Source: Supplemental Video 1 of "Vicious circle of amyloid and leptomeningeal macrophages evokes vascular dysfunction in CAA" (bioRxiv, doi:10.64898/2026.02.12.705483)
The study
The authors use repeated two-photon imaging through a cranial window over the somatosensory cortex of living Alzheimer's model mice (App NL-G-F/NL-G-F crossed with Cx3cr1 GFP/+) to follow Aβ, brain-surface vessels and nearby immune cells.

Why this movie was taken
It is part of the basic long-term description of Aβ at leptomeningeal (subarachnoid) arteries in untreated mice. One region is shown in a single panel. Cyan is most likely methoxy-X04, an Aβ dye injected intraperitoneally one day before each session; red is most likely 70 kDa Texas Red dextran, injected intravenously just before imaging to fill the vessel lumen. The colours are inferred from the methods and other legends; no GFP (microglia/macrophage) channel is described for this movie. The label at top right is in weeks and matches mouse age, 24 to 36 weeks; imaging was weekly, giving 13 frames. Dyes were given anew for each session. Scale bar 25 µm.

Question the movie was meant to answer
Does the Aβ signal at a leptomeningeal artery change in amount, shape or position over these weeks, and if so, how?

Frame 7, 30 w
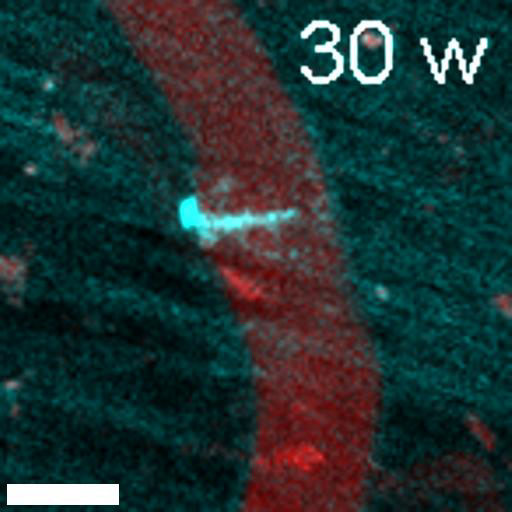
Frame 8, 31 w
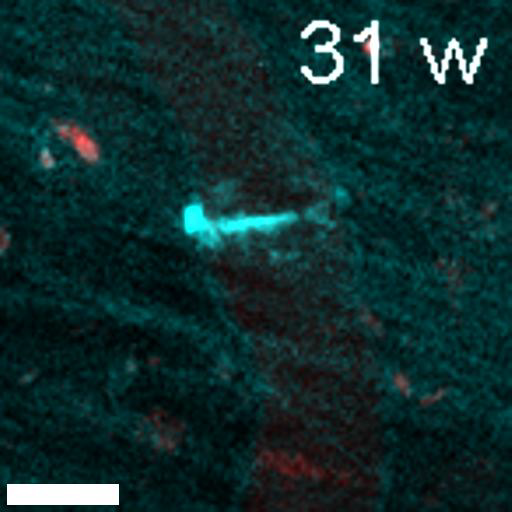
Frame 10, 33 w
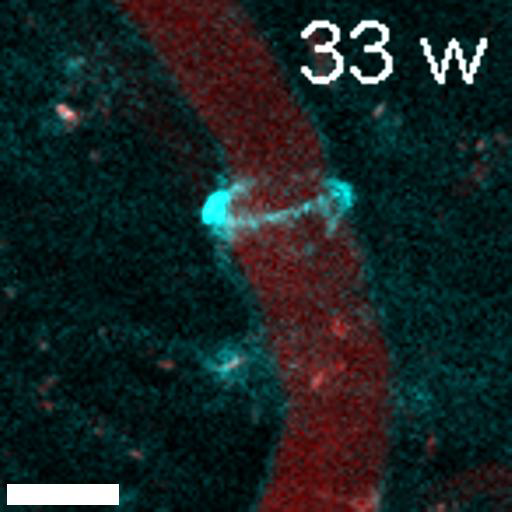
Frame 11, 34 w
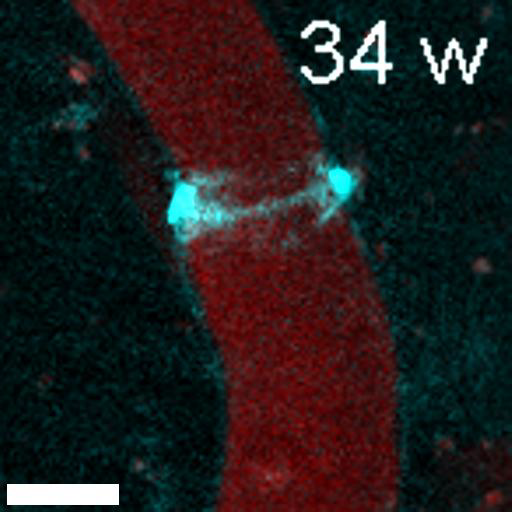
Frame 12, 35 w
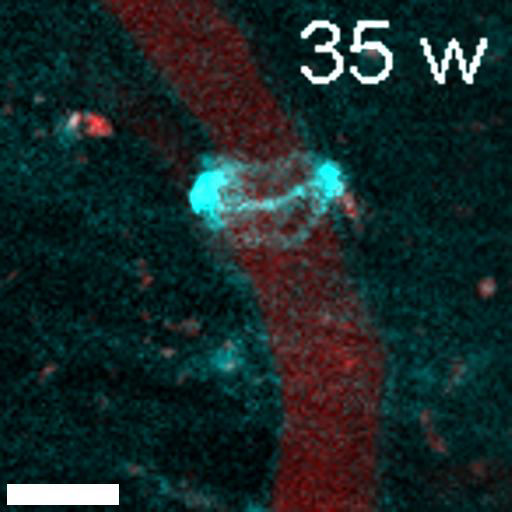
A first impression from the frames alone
The opposite-wall deposit appears as a separate spot in line with the arm before a continuous link is visible. The frames show a faint spot at the opposite wall at 31 w, beyond the arm tip and roughly in its line. It is compact at 32 w and joined by a thin beaded strand at 33 w. A single advancing tip would have filled the gap first. Inference: the same ring of wall may favour aggregation at distant points, either by seeding through a basement membrane sheet or because clearance or mechanics are locally abnormal around the whole ring. A link in an unsampled or dim plane could also explain the gap.

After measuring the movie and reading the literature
Artery amyloid ring fills in patch by patch
In the one artery ring filmed, an amyloid spot appeared at the far wall before the strand reaching it looked continuous, but a faint patch was already in between, other patches were also present to either side, and a thin strand missed by the imaging cannot be ruled out.

What cannot be tested comes first: the movie has one ring, weekly frames and no depth, so cause and separate nucleation are open.

Amyloid in brain-surface arteries forms bands around the vessel. The first reader saw a spot at the wall opposite the original deposit, joined later. The spot is real: at 31 weeks it is far above control paths on the same artery (z=7.8), a week earlier it is not (z=1.4), and a clear strand reaches it at 33 weeks.

It was not the first new signal beyond the tip. At 30 weeks a faint patch already lies between tip and far wall, above all 7 controls but only just above the brightest peak elsewhere on the vessel (55 against 47). It is not detectably linked to the tip.

Is the gap real? The measurements pull both ways. The path is brighter than controls at 31 and 32 weeks and this survives shifting the endpoints. Yet the arm's own blur is enough to give the 31-week value, so an unfilled gap then is not refuted. At 32 weeks the old arm itself looks fainter (188 to 77) and the vessel wider, so that week's gap may be partly sampling. A ring seen from above is also brightest at the walls: a joined ring in Video S2 shows a ratio of about 3.4, but the 32-week ratio here is higher, 6.5.

A count along the vessel changed my reading. At 30 weeks 4 detached patches lie within about 18 µm of vessel length around the arm, and only 1 of 4 is ahead of its tip; patches beside it recur at 31 weeks. Growth therefore looks patchy within a band, not along one line.

I favour separate patches appearing near the arm and then merging (0.55, 1 of 1 ring). An under-sampled continuous strand is the main rival (0.3). An independent far-wall seed is less likely (0.1), since the intermediate patch came first, though it is faint.

The preprint prints this ring in Figure 1M and describes spots becoming rings by seeding, without order or gaps in the passages read. In Figure 1J 2 of 3 deposits look broken before they join. Figures 2, 4 and S8 add no order of filling. Human tissue places early amyloid in muscle-layer basement membranes, a possible guide that nothing here images. The authors' z-stacks at 29-33 weeks, scored over all rings, would decide.

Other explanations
1) A continuous thin strand or surface sheet present by 30-31 w but under-sampled. For: bottlenecks above controls at 31 and 32 w, arm dims at 32 w, edge-on brightening. Against: no link above controls at 30 w; blur can explain the 31 w bridge. 0.3. 2) An independent far-wall seed with two fronts meeting (first reader). For: fast growth of the knob, 32 w wall ratio 6.5, unlinked far-wall spots in Fig. 1J. Against: in this ring an intermediate patch came first (1 of 1), though it is faint. 0.1. 3) Growth round the unseen deep side reaching the far wall first: untested. 0.05. 4) Noise or autofluorescence as the wall spot: rejected (z=7.8, persists to 36 w).

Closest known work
Nearest: the source preprint (opened, keyword passages): same ring, spot-to-ring and seeding stated; left as new is only the order, patches beside and ahead of the arm before joining, in 1 ring. PMC4827375 (opened, passages): human leptomeningeal Aβ begins in tunica media basement membranes and expands, focal to full circumference; static. PMC12096159 (opened, passages): monthly two-photon methoxy-X04 coverage of the same APP23 pial arterioles; order within one ring not described in the passages read. PMC12880530 (opened, passages): cleared human tissue, surface-to-depth spread. PMC13488262 (opened, passages): monthly CAA area under antibody. Robbins and colleagues on CAA progression is cited in PMC12880530 but was not found or opened; it may already separate growth of old deposits from new ones.

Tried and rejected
Missing tests first: no z-stack, no sub-weekly imaging, no second filmed ring, no blur model. My earlier wording 'a single circumferential track' failed the axial count (1 of 4 detached patches at 30 w lies ahead of the tip) and is withdrawn. My use of the 31 w bridge as evidence that the gap was filled failed the blur check and is withdrawn. Noise as the spot: rejected. One lumen background for thresholds: misleading, replaced by shifted controls. The bottleneck test finds the visible link at 33-34 w (z=14-30) and none at 29 w (z=0.8). Endpoints were first placed by hand; jitter of 3 px does not change 31-32 w values. Control paths overlap, so z is descriptive. Eight literature searches found no paper on order of filling within a ring.

